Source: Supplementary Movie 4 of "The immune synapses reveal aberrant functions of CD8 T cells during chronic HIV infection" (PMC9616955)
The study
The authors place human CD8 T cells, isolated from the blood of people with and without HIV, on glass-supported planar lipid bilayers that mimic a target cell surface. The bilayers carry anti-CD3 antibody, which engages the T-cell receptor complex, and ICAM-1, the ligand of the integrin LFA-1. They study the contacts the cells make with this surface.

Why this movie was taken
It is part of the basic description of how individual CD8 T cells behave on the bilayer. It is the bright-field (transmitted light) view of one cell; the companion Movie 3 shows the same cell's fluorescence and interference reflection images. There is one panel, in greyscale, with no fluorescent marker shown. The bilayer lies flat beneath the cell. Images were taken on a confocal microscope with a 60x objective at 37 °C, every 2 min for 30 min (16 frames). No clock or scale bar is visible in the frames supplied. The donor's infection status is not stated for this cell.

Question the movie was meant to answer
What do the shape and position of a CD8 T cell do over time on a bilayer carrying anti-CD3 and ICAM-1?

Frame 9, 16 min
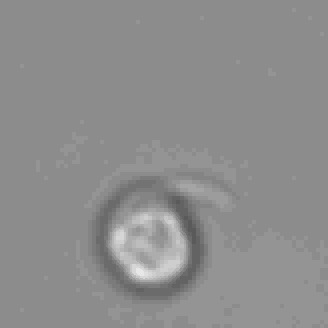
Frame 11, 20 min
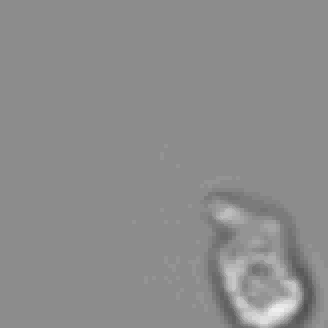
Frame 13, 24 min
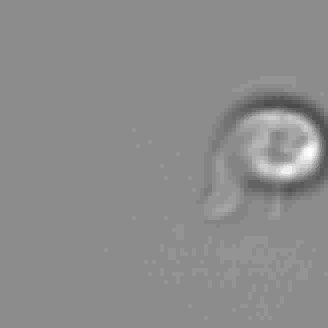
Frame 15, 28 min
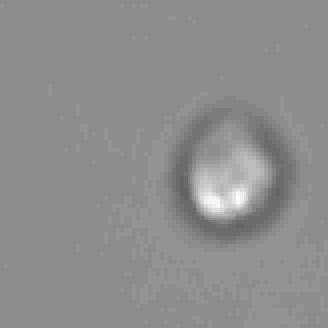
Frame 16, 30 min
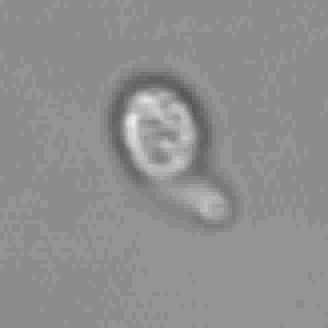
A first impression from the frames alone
The anchor holds its place on a supposedly fluid surface, even with a straight tail on it. Seen: at 24, 26 and 30 min the body lies on different sides of the anchor, up to about a body width away. At 26 min the tail is straight, yet its tip hardly moves and does not slide toward the body. The anchor's slow net drift over the movie is toward where the second cluster lay, and it does not reverse when the body moves to the opposite side. Known: ligands on a fluid supported bilayer can move sideways, so a sustained pull should drag a ligand-bound cluster. Inference: either the pull is very weak and the body swings almost free, or the anchor is held by something less mobile, such as a bilayer defect, contact with the glass, or a large cross-linked receptor patch with high drag. The notes treat the fixed tip as proof of receptor anchoring and do not ask why a fluid surface lets it stay fixed.

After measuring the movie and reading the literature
T cell's foothold stays still but can slide
In one T cell, the spot holding it to a fluid artificial membrane often stays still while the body swings around it, yet it also slides and merges with other spots, so it is not stuck to a permanent flaw; why it holds was not tested.

What could not be tested comes first. Why the anchor holds needs FRAP, force measurement, faster imaging and more cells; none is available. What follows is one cell at 2 min steps.

Seen. The tail tip sits on an anti-CD3 spot with a small adhesion area in the companion movie of the same cell. The spot is nearly still in 6 of 6 intervals at 4-10 and 20-26 min (under 0.5 native px, about 0.2 um) while the body moves up to nearly a cell width. At the strictest threshold two late steps rise to 0.6-0.8 px.

Two parts of the first reader's account change. At 24-26 min a further spot lies near the body, so the straight tail joins two footholds and does not test a lone anchor. And the anchor can slide: in 4 of 4 intervals from 12 to 20 min it moves 0.75-2.7 px toward a second spot, which comes the other way and becomes one with it. This is against a permanent defect or glass bond, as are the ordinary signals at the merged site before it formed. A slight green excess at the first site at 2 min leaves a small gap in that argument.

Counts against my reading. In 3 of the 4 sliding intervals the body lies in the same direction as the partner; one interval separates them. With the third spot the anchor moves toward it in 1 of 3 intervals, by an amount close to noise. At 10-12 min it moves about 1 px away from both body and partner, and at 28-30 min it shifts 1.5 px during fusion. I therefore no longer claim that it slides only toward other footholds.

Inferred. Body swing through fluid needs hundredths of a piconewton or less, and a cross-linked patch has much more drag than one anchored protein (<3e-9 Pa s m). This supports the reader's weak pull and high-drag patch. Temporary pinning remains open, because the stillness implies more drag than hundreds of independent anchors would give. In a kinapse, another cell, the patch travels with the cell.

The source paper shows the wobble, the merger and a nearly straight focal kymograph, without discussing the hold. Figs 1 and 6 and Supplementary Figs 1 and 2 were viewed. The nearest paper opened, PMC3284572, already reports that anti-CD3 clusters move and coalesce when ligands are mobile. What is left is one example of a tether under a swinging body, mostly explained by known physics.

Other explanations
1. Permanent bilayer defect or glass bond, about 7%. For: stillness, dark IRM under the spot. Against: anchor slides in 4 of 4 intervals at 12-20 min and the second spot slides about 12 px; signals before formation at the merged site are ordinary (IRM 125 vs 127+/-2, ICAM-1 59 vs 56+/-4, green 23.7 vs 23.5+/-2.5). At the first site green was 28 vs 23+/-2 in frames 1-2, driven by frame 2, when accumulation may already have begun; a pre-existing patch there is not strictly excluded.
2. Reversible pinning, released by pN forces, about 30%. For: drag higher than independent anchors give; the small early spot is as still as the large late one. Against: no test either way.
3. Body pull drives the 12-20 min slide, about 30%. For: body within 22 degrees of the step in 3 of 4 intervals. Against: no slide at 4-10 min with the body on that side at up to 33 px (3 of 3 intervals); 14-16 min step nearer the partner direction.
4. Tension balanced between two footholds. For: third spot present at 22-28 min. Against: cannot explain 4-10 min with one spot.
5. Drift, repeated frames: rejected.

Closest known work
Nearest opened: PMC3284572 (passages): on anti-CD3 bilayers, microclusters move and coalesce on fluid membranes and are mostly stationary at low mobility. Same: ligand mobility governs movement and merger. Different: spread Jurkat cells, no tail, no swinging body.
PMC8096839 (passages): fluid bilayers let T cells drag ligands sideways; drag <3e-9 Pa s m per anchored protein, <0.4 fN at cluster speed. Same: drag on fluid bilayers. Different: single sensors.
PMC2912367 (passages): TCR clusters carried by frictional coupling to actin; confined clusters slow the flow. Different: made barriers.
PMC12354883 (passages only): tangential force is not sustained on fluid bilayers.
Abstract only: PMC6023006 (diffusion models).
Left as new: one example of a focal anti-CD3 tether still under body swing; not found in searches 29, 33-35, which do not prove absence.

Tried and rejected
My first title, that the foothold slides ONLY toward other footholds, was rejected: the 10-12 min move (about 1 px away) and the 28-30 min move contradict it, and third-spot pairing is 1 of 3. Content-weighted meeting point is not constant (183, 169, 174, 179) and is not claimed. First body segmentation failed, replaced. Raw 28 min jump rejected as anchor motion. At threshold 90, 16-18 min gave 4.2 px in a check because the two spots merged in the downsampled mask; threshold 150 (2.0 px) is used and agrees with a check. Movie 11 rejected as a control for field jumps.

